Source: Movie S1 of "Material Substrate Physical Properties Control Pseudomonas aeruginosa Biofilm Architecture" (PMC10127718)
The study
The authors grow biofilms of the bacterium Pseudomonas aeruginosa under flow in microfluidic channels whose floor is a thin (about 50 µm) film of poly(ethylene glycol) diacrylate (PEGDA) hydrogel. They vary the chain length and concentration of the gel precursor and examine biofilm formation on the different gels.

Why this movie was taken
It follows the early stages of biofilm formation on two gels of similar stiffness (Young's modulus) made from precursors of different chain length. Left panel: 6 kDa PEGDA, 10% wt/vol. Right panel: 0.7 kDa PEGDA, 10% wt/vol. The bacteria are strain PAO1, apparently wild type (the caption does not give the genotype). Cells were left to adhere for 30 min before flow (10 µL/min, 25°C) was started. Imaging is phase contrast with a 40× objective, in grey levels; no fluorescent marker is shown. One frame every 15 min, 64 frames, printed clock from 0 to 15 h 45 min. Scale bar 50 µm.

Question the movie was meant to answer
How do the bacteria occupy the surface over the first hours of growth on each gel, and does this differ between the two gels?

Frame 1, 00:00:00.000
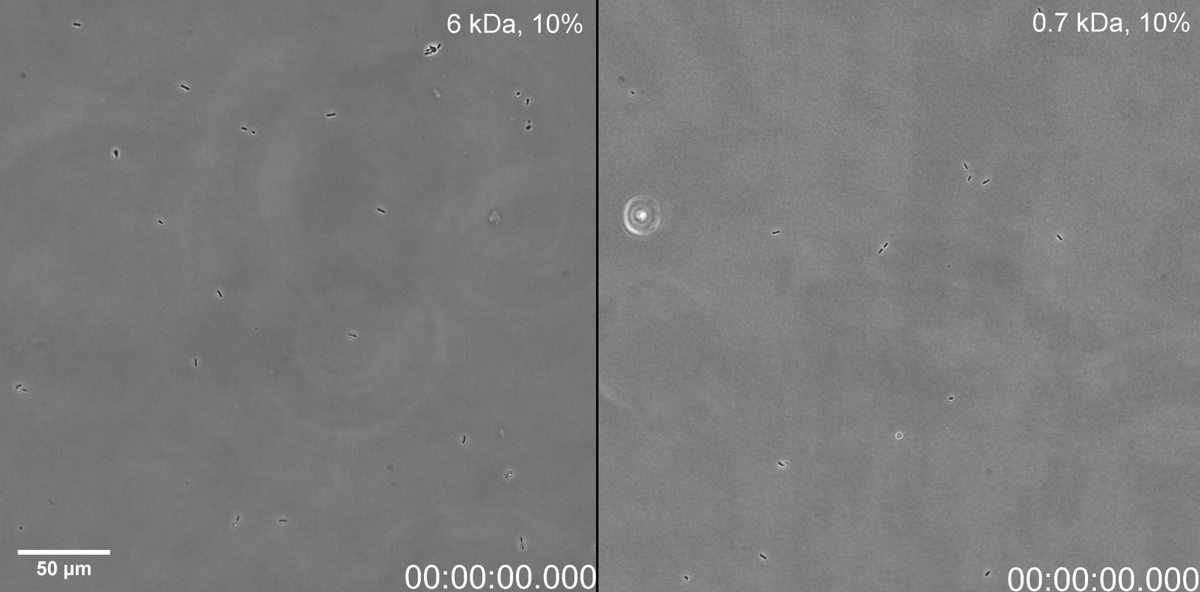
Single founder cells of *Pseudomonas aeruginosa* have settled on both hydrogels, and neither surface yet carries a microcolony. Each founder is a rod a few micrometres long, dark in phase contrast because it refracts light more than the medium. Most lie lengthwise on the gel, well apart from one another. Some sit in close pairs, and one rod in the close-up seems pinched at its middle, so division is probably under way. A few small clusters on the 6 kDa gel, the largest about six rods, may have landed together.

From other work, PAO1 swims with a polar flagellum, then crawls by extending and retracting type IV pili. Surface contact can raise cAMP and c-di-GMP, the latter favouring adhesive polysaccharides such as Psl. Whether daughters stay put or crawl away then decides if growth builds compact colonies or a thin, spread layer, while flow supplies nutrients and removes loosely held cells.

The PEGDA mesh should be far too fine for cells to enter, so they must grow on top. With stiffness similar, the comparison probes precursor chain length, which could alter how pili or adhesins grip. The 6 kDa field starts with almost twice as many cells, nearly thirty at about eighteen sites against about fifteen, so later coverage must be judged against that head start.

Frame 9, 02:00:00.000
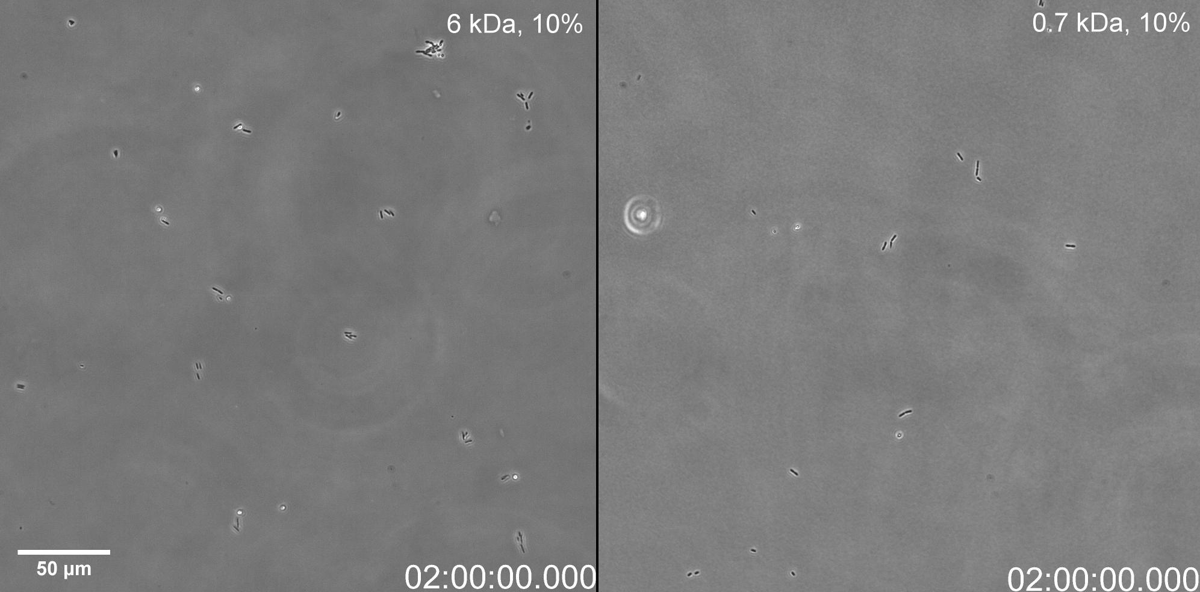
Cells on both gels are growing and dividing, but their daughters behave differently. On 6 kDa PEGDA, many founders have become groups of two to four touching cells close to the original landing sites, and the largest cluster has expanded. These daughters seem to stay where they are born, the first step toward microcolonies.

On 0.7 kDa, rods also lengthen and divide, yet offspring often separate or vanish. The lower founder creeps steadily, roughly 25 µm over two hours, while elongating. Another rod's descendants spread apart, and two others lengthen and then shorten with no sister left beside them, implying that a daughter departed. Cell number therefore rises little, more from losses than from failed division. Neighbours move in different directions, which favours pilus-driven twitching over passive drag by flow, though pili are not visible here.

Bright spots on both gels are probably rods tilted up on one pole, a weaker hold that may precede detachment.

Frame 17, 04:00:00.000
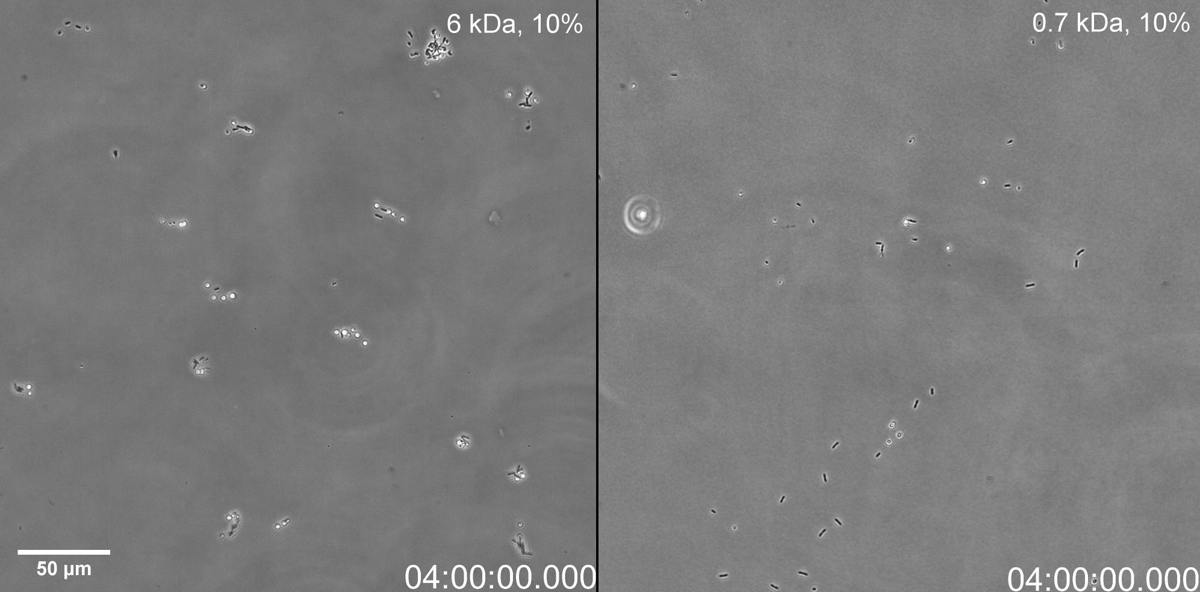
The two gels now show two different ways of growing. On 6 kDa PEGDA, daughters stay within a cell length or two of their mothers, so most founder sites carry compact groups of roughly four to ten cells, and the largest cluster is thickening into a small microcolony. Most of the surface between groups stays bare.

On 0.7 kDa, cell number has roughly doubled or more, but sisters keep moving apart. Descendants of the lower founders now form a loose trail nearly 100 µm long, its rods about 10 µm apart, most of it assembled after three hours. Division continues on both gels; what differs is how far daughters travel, probably by pilus-driven crawling, though some cells may have arrived from the flow.

My earlier view that losses on 0.7 kDa largely cancel growth no longer fits. Nor does tipping upright necessarily precede detachment: on 6 kDa, several tilted rods lie flat again or persist within growing groups, suggesting durable polar attachment.

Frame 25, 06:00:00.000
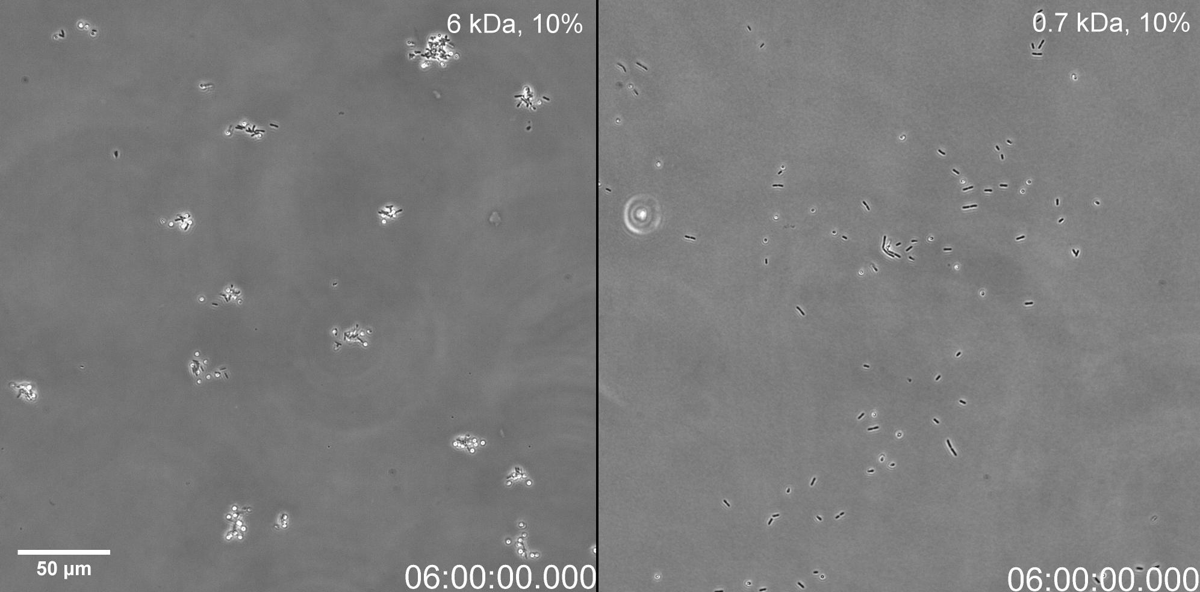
Both populations keep dividing at perhaps similar rates, but the gels sort their daughters ever more differently. On 6 kDa PEGDA, nearly every group grows at its original site, many to about ten cells or more. Cells still move locally: two rows of rods have drawn into rounded clumps, so these colonies are shaped by short-range rearrangement as well as growth. Many rods stand on end, and some hold their place at a group's edge for an hour or more, supporting firm polar attachment. Cell-to-cell adhesion, perhaps through Psl, could also hold groups together.

On 0.7 kDa, visible cells slightly more than double, from about 40 to about 95, and spread over much of the field. Contact does not hold them: the lower lineage gathers into a small cluster around 5 h, then disperses by 5 h 45 min. The trail I described was therefore a passing arrangement. Near the centre, touching rods now form a new group beside dispersing neighbours, probably sisters not yet separated by twitching.

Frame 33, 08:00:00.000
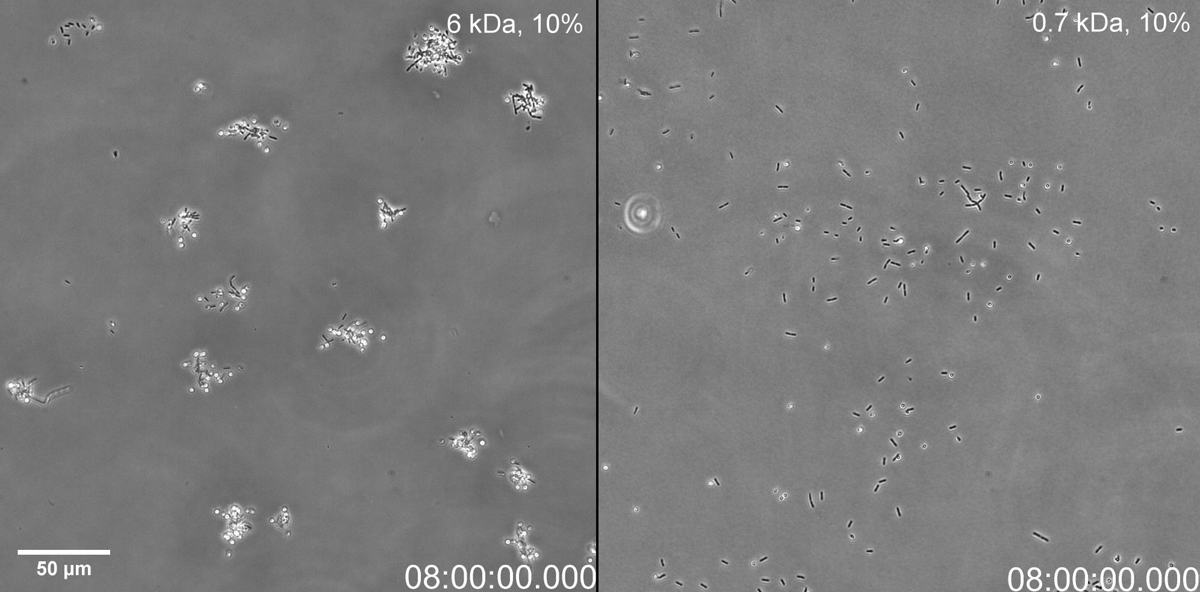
Daughters on 6 kDa PEGDA keep building colonies where they were born, while those on 0.7 kDa keep turning division into spread. On 6 kDa, all the larger groups hold their sites and enlarge; the central group's footprint nearly doubles, from about 150 to 290 µm². Several push out end-to-end files of rods that then bend or fold: one row draws back into a rounded clump, and the file at the left-edge colony swings between frames, so it is probably anchored mainly at its base. One isolated rod lands on bare gel near that colony by 6 h 15 min, tips upright, holds its place and becomes two by 7 h 15 min, so a cell arriving from the flow, perhaps shed by a colony, can found a new group. Other isolated rods are gone by the next views, so settlement is not assured.

On 0.7 kDa, visible cells rise from about 95 to about 185 and reach previously empty areas. The central group enlarges until about 6 h 45 min, then scatters by 7 h 15 min, supporting delayed separation of sisters; another knot has since formed nearby.

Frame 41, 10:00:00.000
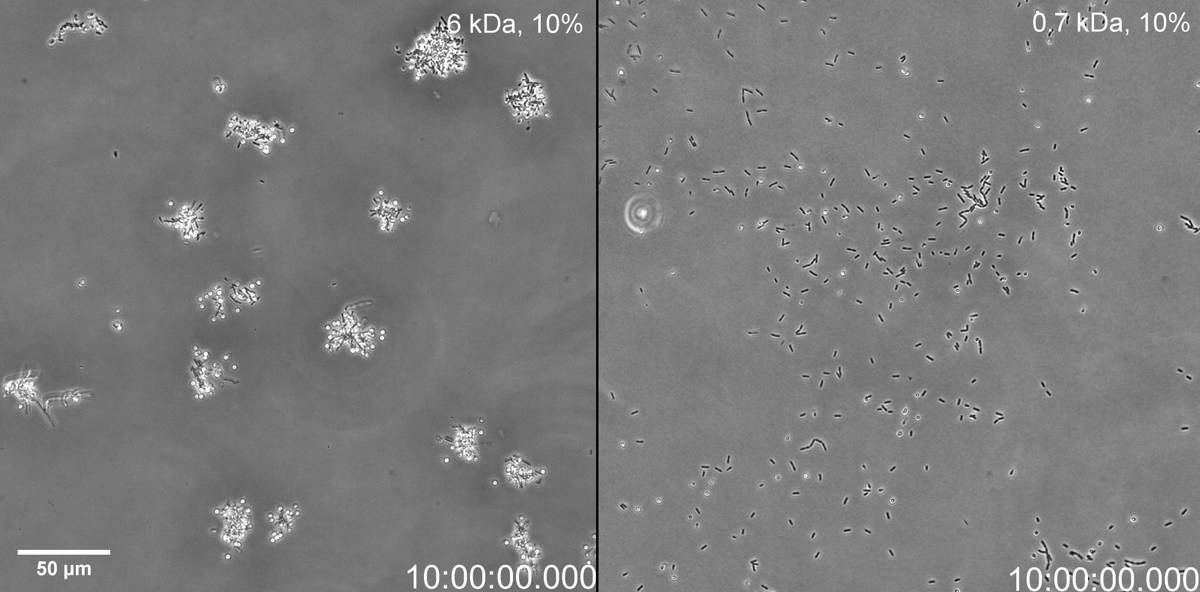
Colonies on 6 kDa PEGDA now grow outward and probably upward, while the 0.7 kDa population fills in its spread layer. On 6 kDa, every main group keeps its site. The central one again nearly doubles its footprint, to about 550 µm². From about 9 h it bears a curved, blurred file of cells, and the left-edge colony carries two files by 10 h. The blur suggests these chains have lifted off the gel or sway in the flow, held by cell-to-cell links and a basal anchor. One looser group draws into two neighbouring clumps, again showing local rearrangement. The rod that settled alone near the left-edge colony after 6 h is now a small group of about four cells, so its descendants stay together too.

On 0.7 kDa, visible cells double to about 375, and most remain separate. However, the branched knot beside the centre persists and grows throughout the two hours, and another crowded patch forms near the lower-right edge. Contacts there can therefore outlast the earlier, transient groups, perhaps because births locally outpace dispersal or adhesion is strengthening.

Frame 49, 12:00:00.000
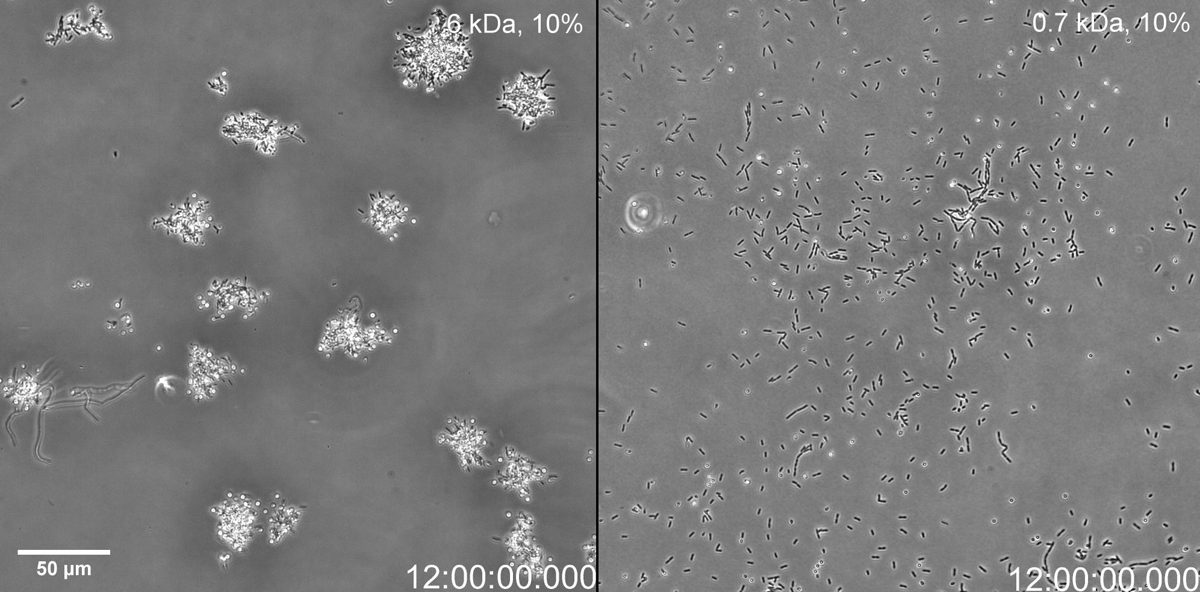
Growth on 6 kDa PEGDA now enlarges established colonies until neighbours nearly meet, while the 0.7 kDa population keeps adding mostly separate cells. On 6 kDa, the pair of clumps I described at 10 h closes back into one colony, so that split was temporary. The left-edge colony's files lengthen from roughly 25 to 50 µm, consistent with cells growing and dividing along a chain without separating, though incomplete division could look similar. The files point in different directions and bend, so flow alone does not set their course. At 11 h a blurred piece of chain lies beyond the longest file, and by 11 h 15 min a bright, upright bundle stands anchored in the gap beside the neighbouring colony, where it stays. It is probably a fragment that broke off and lodged downstream. The central colony's file straightens and grows from about 14 to 22 µm, then is gone by 11 h 45 min, with only a short hook at 12 h; it probably broke off or lifted out of focus.

On 0.7 kDa, visible cells rise to about 700. The central knot persists, and short end-to-end files appear elsewhere, so chaining is not exclusive to 6 kDa. Sisters may now be separating more slowly, yet most still disperse.

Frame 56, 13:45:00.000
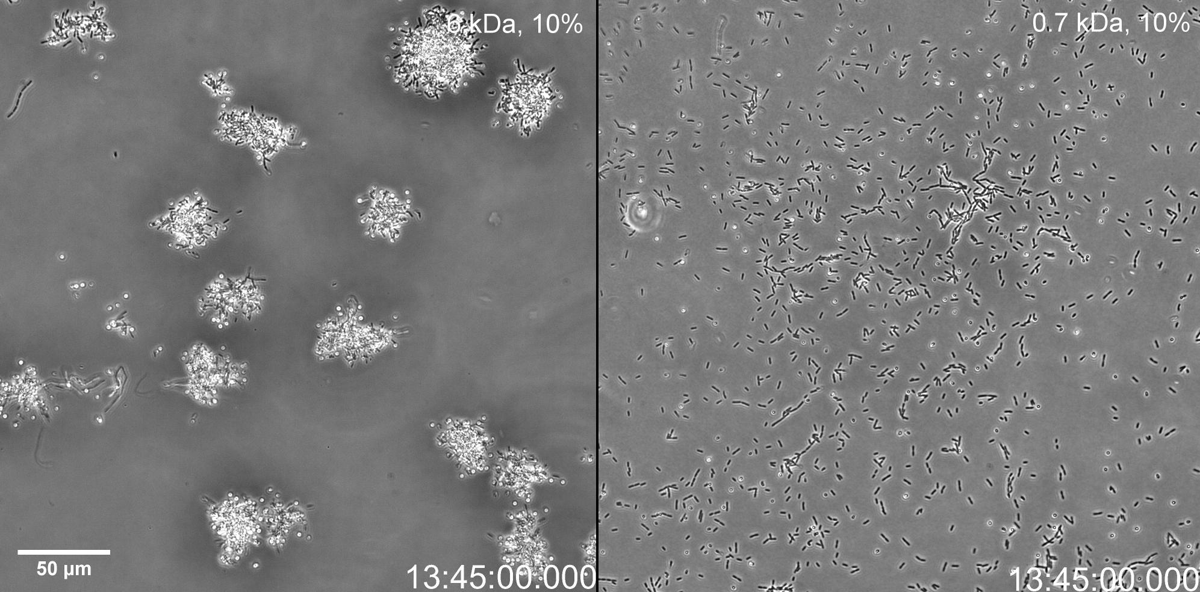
Colonies on 6 kDa PEGDA keep expanding in place and begin to merge, while the 0.7 kDa population is becoming dense enough for cells to touch often. On 6 kDa, the bottom pair closes its gap by about 13 h 15 min, so fusion there comes from growth rather than migration. The left-edge colony's file buckles and loops, reaches the bundle lodged beside the neighbouring colony at 13 h 15 min, then is mostly replaced by shorter pieces. It probably broke or left focus, so that link is brief. The bundle itself meets the neighbouring colony's edge by about 13 h 30 min and stays joined, so a lodged chain can add to an existing colony. A lone pair on bare gel grows into a file, from roughly 8 to 25 µm long. That near-tripling suggests doubling in just over an hour.

On 0.7 kDa, visible cells rise to about 1,100. The central knot widens into a branched network and touching files multiply around it, probably through crowding and slower separation. Yet one lower file lengthens by 12 h 30 min and has broken into pieces by 13 h, so chains still come apart.

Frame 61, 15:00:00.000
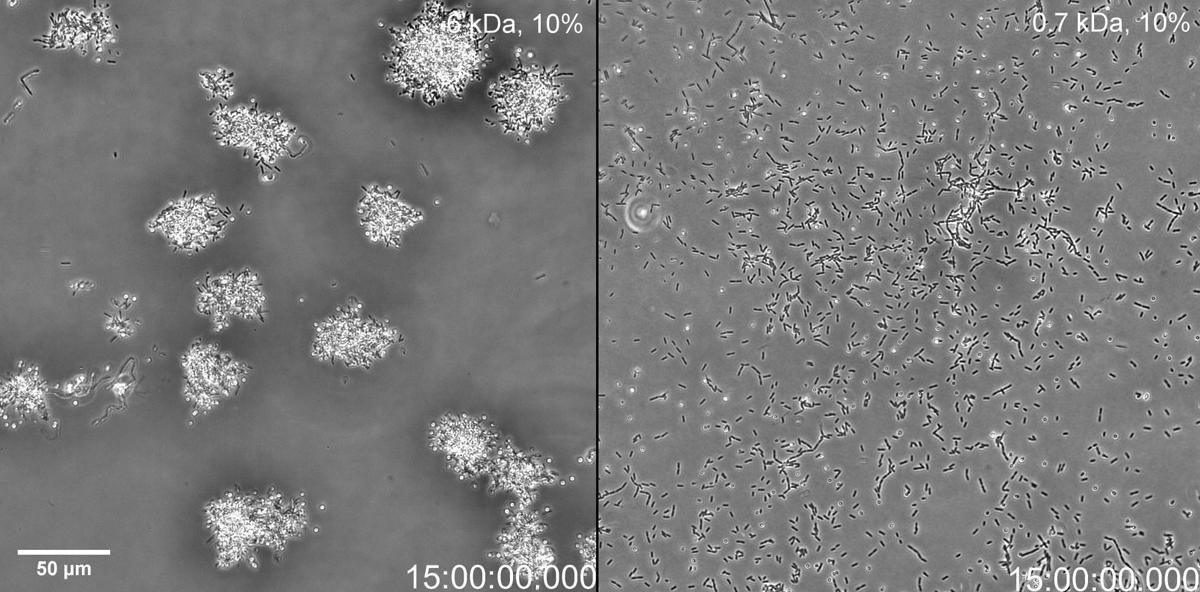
Colonies on 6 kDa PEGDA keep consolidating, while the 0.7 kDa population thickens into a crowded but still mostly single-layer carpet. On 6 kDa, the lower-right colonies now join in a continuous band and the large upper-right pair nearly touch. The colonies' combined footprint grows by only about a quarter in an interval that may span about one doubling, so many new cells are probably stacking upward or being shed. Several rods newly on bare gel near the colonies fit shedding, though arrival from the flow is possible.

Files remain temporary. One on an upper colony lengthens until 14:45, then by 15:00 only a short tuft with tilted cells remains, so it folded back or broke; its neighbour curls into a hook. The lone file bends and then splits into shorter pieces, so its cells persisted without forming a compact colony.

On 0.7 kDa, visible cells rise to perhaps 1,500. The central network persists with more bright, tilted or overlapping cells, possibly the beginning of local stacking, while most rods elsewhere remain separate.

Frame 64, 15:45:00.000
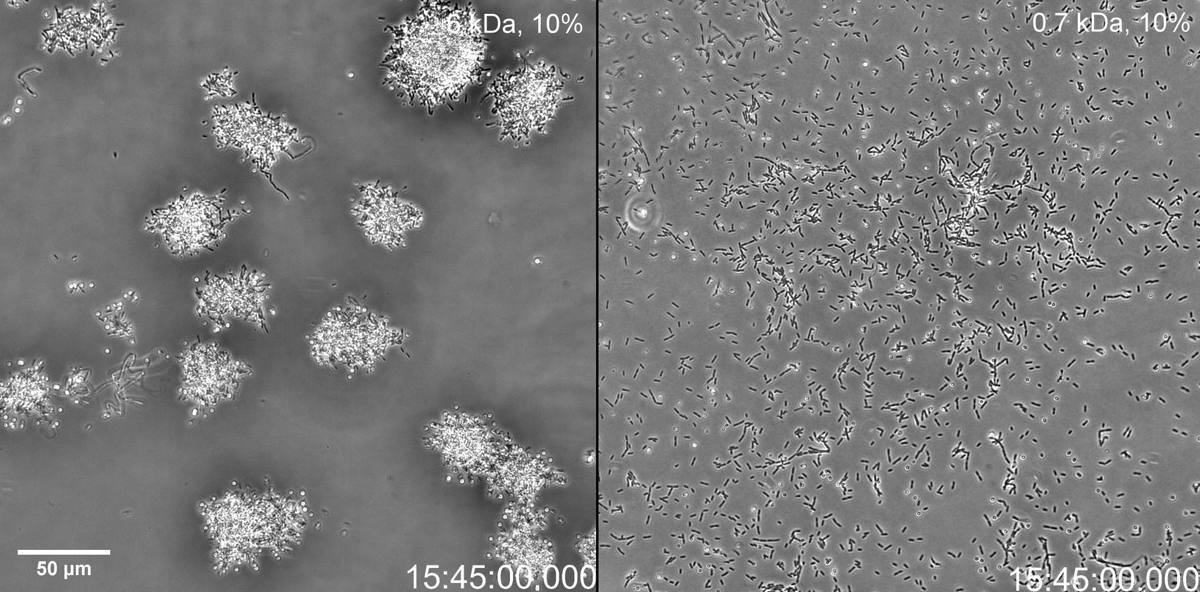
By the end of the movie, *P. aeruginosa* has built anchored, probably multilayered colonies on 6 kDa PEGDA but a crowded, mostly single-layer carpet on 0.7 kDa. On 6 kDa, colonies hold their sites and their combined footprint widens by under a fifth; the upper-right pair closes almost to contact. The tuft on an upper colony reappears as a blurred file, swings as a hook, then lies straight and sharp, roughly 20 µm long. Growth alone would hardly give that in 45 min, so folding back now seems likelier than the breakage I also allowed. Faint streaks between colonies are probably loose cells carried by flow, fitting shedding or upstream supply.

On 0.7 kDa, contacts and short files multiply around the central network, but many rods remain separate and no comparable colony forms.

Both populations grew, so the contrast lies mainly in daughter retention versus dispersal. In another movie of the study, PAO1 lacking the pilus-retraction motors PilT and PilU builds compact colonies on this same 0.7 kDa gel, so the spread probably needs pilus retraction. Whether 6 kDa suppresses twitching through stronger anchoring or poorer pilus pulling is not shown here.

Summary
*Pseudomonas aeruginosa* founders settled singly or in small groups on both gels, then grew and divided for 15 h 45 min; where the daughters went set the population's form. On 6 kDa PEGDA, most daughters stayed beside their mothers. Compact groups of roughly four to ten cells stood at most founder sites by 4 h, filled out through growth and short-range rearrangement, and became dense, probably multilayered colonies by 10 h. From about 13 h some neighbours fused as they expanded, while about four fifths of the gel stayed bare.

On 0.7 kDa, sisters usually moved apart. A loose trail at 4 h and clusters at 5 to 7 h dispersed, and visible cells rose from about 40 at 4 h to about 375 at 10 h and perhaps 1,500 at 15 h. The result was a crowded, mostly single-layer carpet, with a lasting network near the centre and smaller crowded patches elsewhere. Twitching by type IV pili probably drove this spread, and adhesion probably held the 6 kDa colonies together, but neither pili nor adhesins were visible.

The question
The bacteria occupy the two surfaces differently: on 6 kDa PEGDA they fill isolated sites with anchored colonies, and on 0.7 kDa they spread as separate cells across the field. The movie answers this clearly for these two fields. The difference is plain at 4 h, strong at 10 h and persists at 13 h 45 min and 15 h 45 min. It is not explained by the 6 kDa field's nearly twofold larger start, because more founders alone would not keep daughters together.

Attributing it to chain length is only partly supported. One field per gel is shown, and mesh size, hydration or surface chemistry may differ despite similar stiffness. On the mechanism, other movies of the study point to twitching: PAO1 lacking the retraction motors PilT and PilU builds compact colonies on the same 0.7 kDa gel, and cells travel visibly less on 6 kDa than on a 20% 0.7 kDa gel, though that gel is probably stiffer. In other work too, PAO1 without type IV pili forms dense colonies whatever the gel stiffness (PMC10259483). Loss of PilT also raises surface pili (PMC11960060), so extra adhesion could contribute. What makes twitching weaker on 6 kDa remains unanswered.

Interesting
First, some 6 kDa colonies extend flexible end-to-end files (10 h, 13 h 45 min, 15 h 45 min), which fold, swing and disappear. A probable fragment lodged beside a neighbouring colony at 11 h 15 min and had joined it by about 13 h 30 min, so files may carry cells between colonies. The retraction mutant also grows in files on 0.7 kDa, so files may form wherever pili do not pull sisters apart. I am confident of the files, unsure of their nature. Membrane and septum dyes, with Psl staining and a *psl* mutant, would distinguish incomplete division from adhesion.

Second, visible cells on 0.7 kDa double only about every two hours, although single lineages there lengthen as fast as the isolated 6 kDa file, doubling in roughly 60 to 75 min. Many daughters therefore probably leave the surface or crawl out of view, rather than grow slowly; confidence is moderate, given few lineages and late counts blurred by touching cells. Tracking lineages at high frame rate and counting cells in the outflow would test this.

Third, 6 kDa founders differ: one near the top centre is gone by 4 h, and another's apparent descendants shift about 10 µm and number only a few cells until about 9 h before forming a compact group, whereas a rod that landed near 6 h 15 min kept its daughters from the start. Surface sensing may vary between founders; confidence is moderate. Single-cell c-di-GMP reporters, with the retraction mutant on 6 kDa, could test this.

